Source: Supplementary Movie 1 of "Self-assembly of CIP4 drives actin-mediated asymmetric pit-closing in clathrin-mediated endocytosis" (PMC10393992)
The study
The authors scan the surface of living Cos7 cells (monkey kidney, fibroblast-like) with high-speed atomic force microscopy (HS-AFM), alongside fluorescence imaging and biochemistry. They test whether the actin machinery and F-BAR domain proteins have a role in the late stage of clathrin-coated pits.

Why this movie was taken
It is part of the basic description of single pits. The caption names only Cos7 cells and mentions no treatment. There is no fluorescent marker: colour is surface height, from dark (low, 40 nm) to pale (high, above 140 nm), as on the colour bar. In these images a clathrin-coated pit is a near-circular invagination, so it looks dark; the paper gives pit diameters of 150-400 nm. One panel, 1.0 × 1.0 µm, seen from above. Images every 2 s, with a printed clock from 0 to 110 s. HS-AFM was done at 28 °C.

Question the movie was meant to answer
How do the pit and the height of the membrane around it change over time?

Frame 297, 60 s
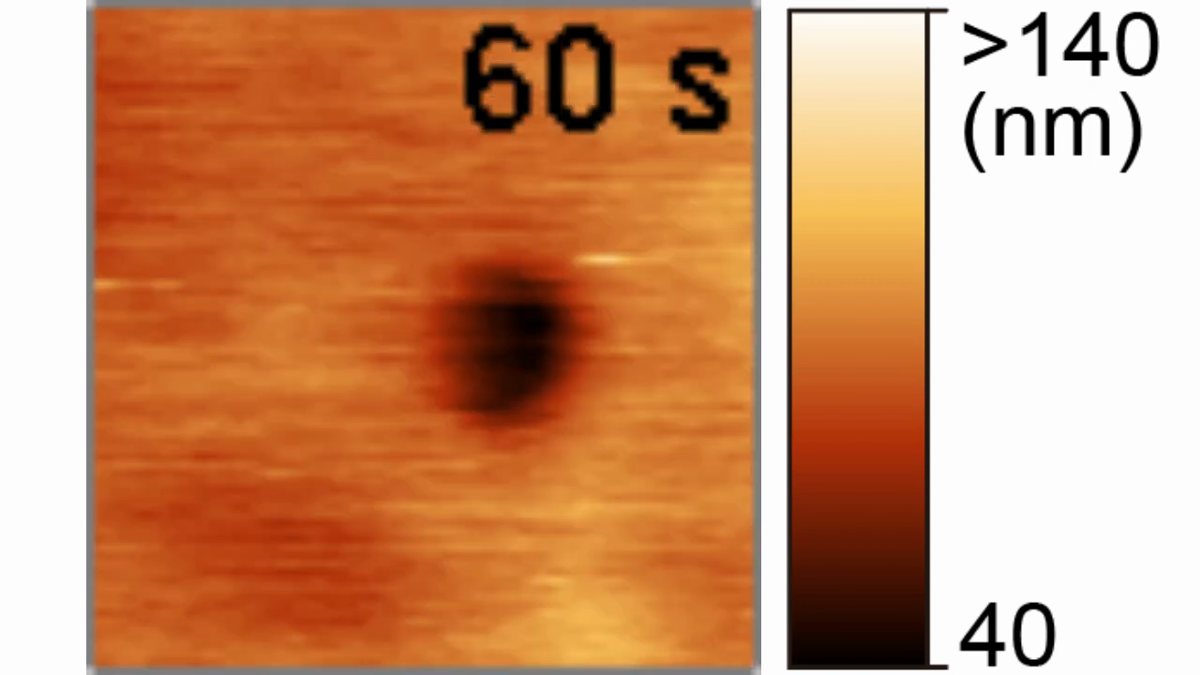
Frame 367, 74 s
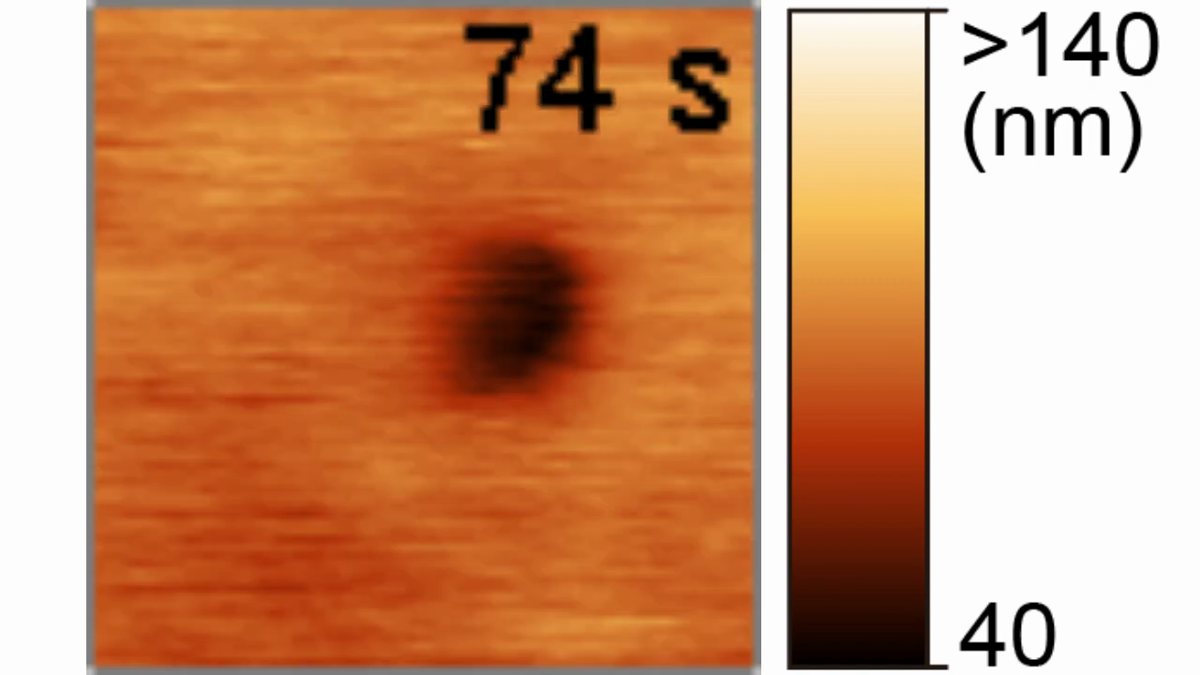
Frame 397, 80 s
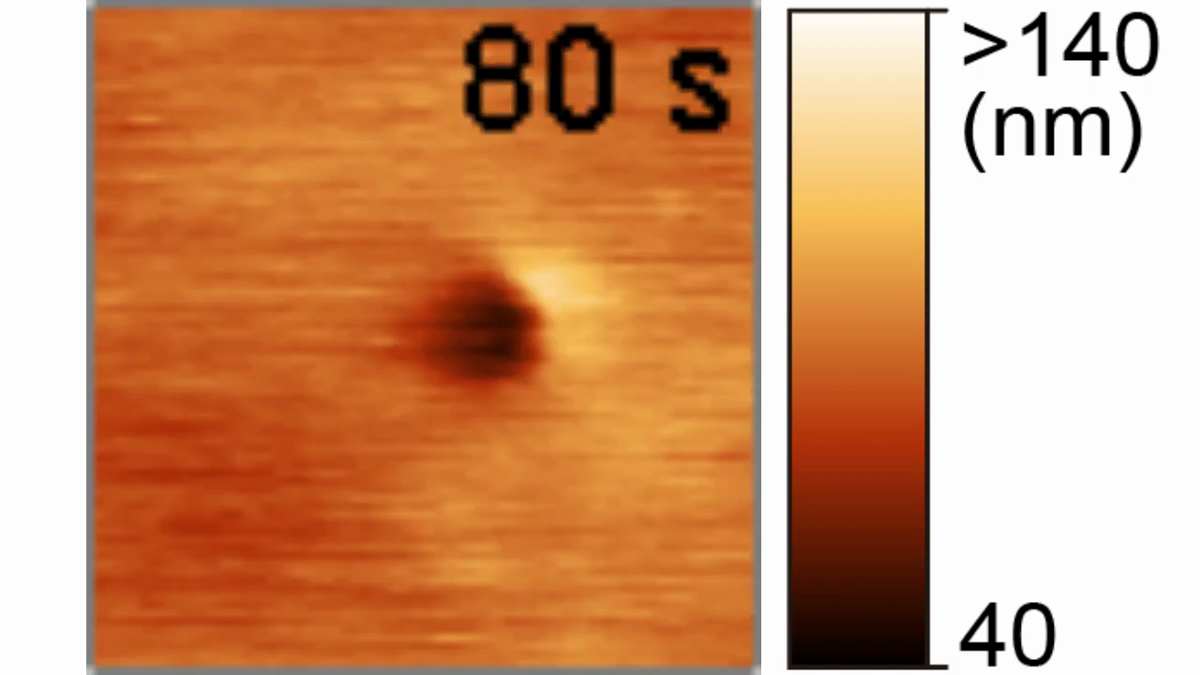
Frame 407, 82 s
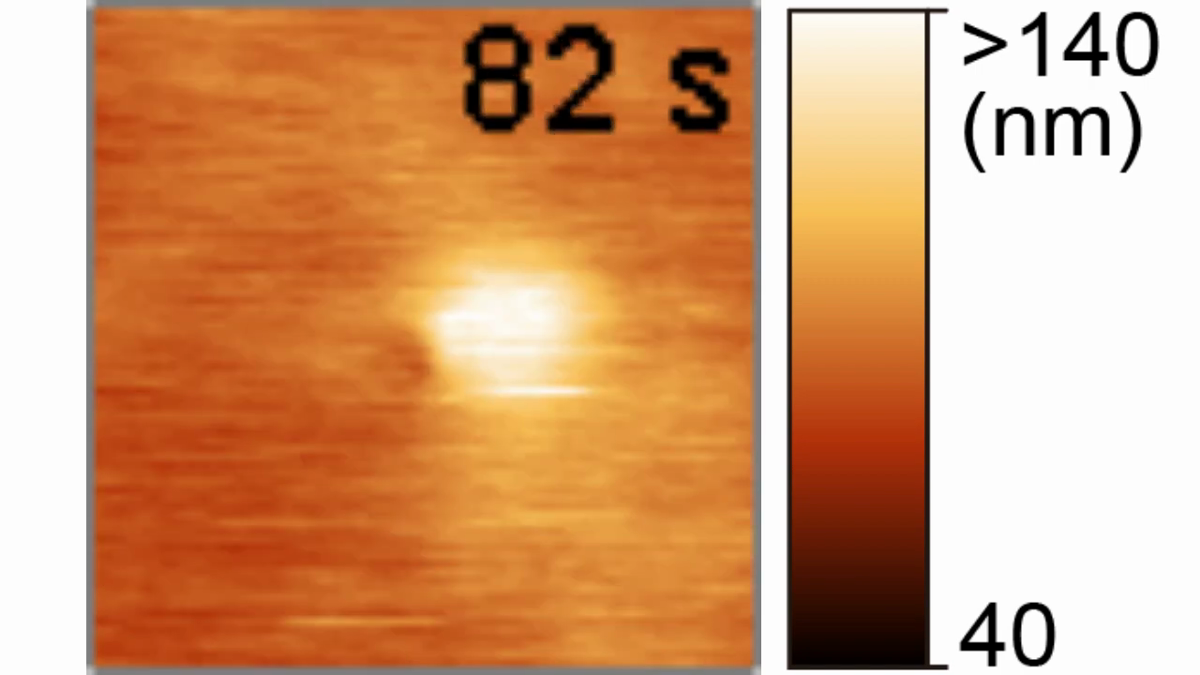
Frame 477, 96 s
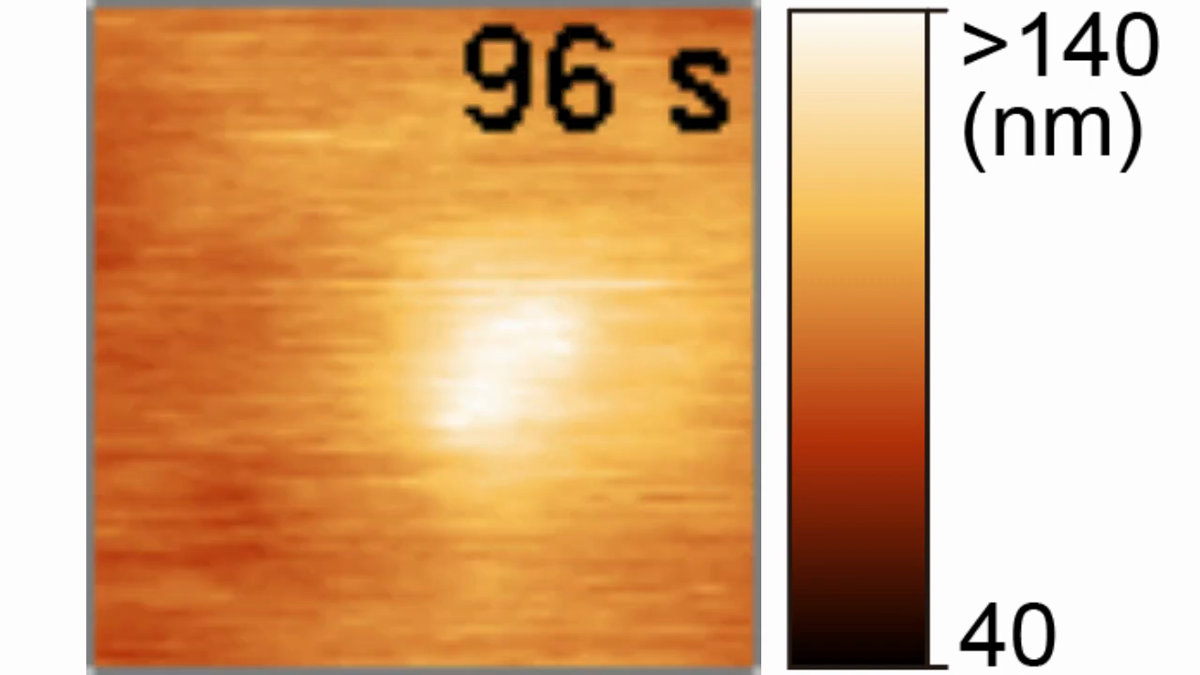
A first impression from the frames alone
Membrane rises from one edge and the last gap shifts around the rim before sealing, so closure looks like an asymmetric sweep rather than an iris. Seen: at 80 s membrane rises on one edge only. At 82 s a cap covers nearly all of the mouth, leaving a dip at the opposite edge. At 84 s the cap has grown an arm past that dip, and the remaining notch sits at a neighbouring point on the rim. By 86-88 s it is gone. A ring constricting evenly would leave a central hole, and none is seen. Known from other work: Arp2/3-dependent swellings cap many Cos7 pits (PMC5953504), and branched-actin machinery can sit on one side of the coat and neck (PMC9217951). Inference: a one-sided nucleator patch, for example F-BAR protein recruiting N-WASP, may seed actin that spreads around the neck. The hooked shape fits a front travelling along the rim better than a flat lid sliding across. This is one pit sampled every 2 s, so the path of the front is barely resolved.

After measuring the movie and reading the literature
A bulge from one side covers the pit
On a living monkey cell, a membrane bulge rises on one side of an endocytic pit and covers it within about two seconds, as the source paper already reports; the notch that seems to move around the rim afterwards is most likely a dent in the outline of the bulge, not a remaining opening.

The mechanism cannot be tested here: the movie has no marker for actin, CIP4, N-WASP or Arp2/3, images come every 2 s, and the scan axis was not rotated. What follows concerns the surface of one pit (1 of 1 in this movie; 0 of 2 other movies show a large one-sided cap, as their labels predict).

The one-sided start is real. From 60 to 76 s the rim is roughly even; at 80 s its east and northeast sectors stand about 15 nm high while the west is at or just below background. Pit and bulge share scan lines, so the asymmetry is not made by the surface changing between lines. By 82 s the former pit centre has risen from about -32 to +45 nm. No central hole is seen, but the neck under the bulge is invisible to the tip.

The claim that the last gap shifts around the rim before sealing is not shown. The dip at 82 s and the notch at 84 s are both at background height within noise. The notch site lay outside the mouth at 76-80 s for any drift up to 40 nm.

Several measurements go against a complete dismissal. The 82-s dip lies close enough to the old mouth edge to be its last visible part, which suits a sweep from one side. Against the larger 74-s mouth, 12 % of 40-nm drift directions would put the notch inside. The outline does change: the dip site rises to +36 nm while the notch site stays near +4 nm, and the measured drift does not explain this. I first read the notch's flat lower edge as a scan-line effect, but 28 of 94 pit and bulge edges have equally flat stretches, so that argument is weak. The best account is a bulge that covers the mouth and then widens unevenly.

A scan artefact is unlikely to create the start side. The right wall is always steeper, yet 2 of 4 readable figure pits start on the left or top, and earlier work found no preferred direction.

The supported part is the source paper's headline, with this movie cited as its example. Its HS-AFM panels in Figs 1-4 and Supplementary Figs 1-2 repeat or perturb the bulge. The nearest independent paper I opened, PMC5953504, already describes swelling that crosses the pit from one side. Only the uneven spread around the rim is left as new, in one pit over one interval, at about 10 %.

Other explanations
1) A closing front travelling round the rim (first reader). For: concavity about 230 deg at 84 s against 198-210 deg at 82 s, dip site raised before notch site, not explained by measured drift. Against: notch at background height and outside the mouth; centre already covered at 82 s; one interval, one pit. About 10 %.
2) Raster or feedback step shapes the notch edge. For: edge flat along the fast axis, -7/-5 nm row step. Against: equally flat stretches are common, 28 of 94 edges; no matching step in background rows. As a contributor about 25 %, lowered from my first version after the null test.
3) The one-sided start is itself a scan artefact. For: right pit wall steeper than left (about 0.5 v 0.3 nm/nm), and the bulge starts on the right. Against: pit and bulge in the same rows; of 4 figure pits where I could see open pit and bulge together, starts were right (Fig. 1a), left and right (Supp. Fig. 1a) and top (siCont, Supp. Fig. 1f), so 2 of 4 are not on the right; no preferred capping direction in PMC5953504. Under 3 %.
4) Ring constriction of the neck hidden under the bulge: cannot be tested by surface height.

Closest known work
PMC10393992 (source, opened): same movie, same one-sided closing, same proposed machinery. No notch moving round the rim in the passages read.
PMC5953504 (opened; nearest independent paper): HS-AFM of Cos7 pits, capping in 54.9 % of events (113 CCPs analysed); swelling 'occurs at one side of the CCP and moves across the pit towards the opposite side', no preferred direction. Left as new: only the uneven advance of the bulge outline around the rim, in one pit.
PMC9217951 (opened): N-WASP and Arp2/3 on one side of coat and neck in human iPSCs; markers, not surface height.
PMC6057269 (abstract only): FCHSD2 annulus around the pit, a more even arrangement. PMC13200699 (abstract only): asymmetric branched actin at apical pits, in microvillus growth.

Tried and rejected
Residual-hole test: none beyond noise at 82 or 84 s; the same search finds the pit at 78 and 80 s. Angular minimum with jittered centre: centred on 205 deg at 82 s and 230 deg at 84 s, wide overlap. Background registration: recovers a known shift on both axes but fails at 84-86 s (405 nm), so I tested all drift directions instead. Flat-edge null: weakened my scan-line argument. Movie 2: rim heights differ by 10-20 nm at 30-42 s, higher on the right, so 'symmetric' is not perfectly even; a small dark spot remains until about 72 s. Movie 3: pit visible at 34 s, gone by 38 s, no visible bulge.

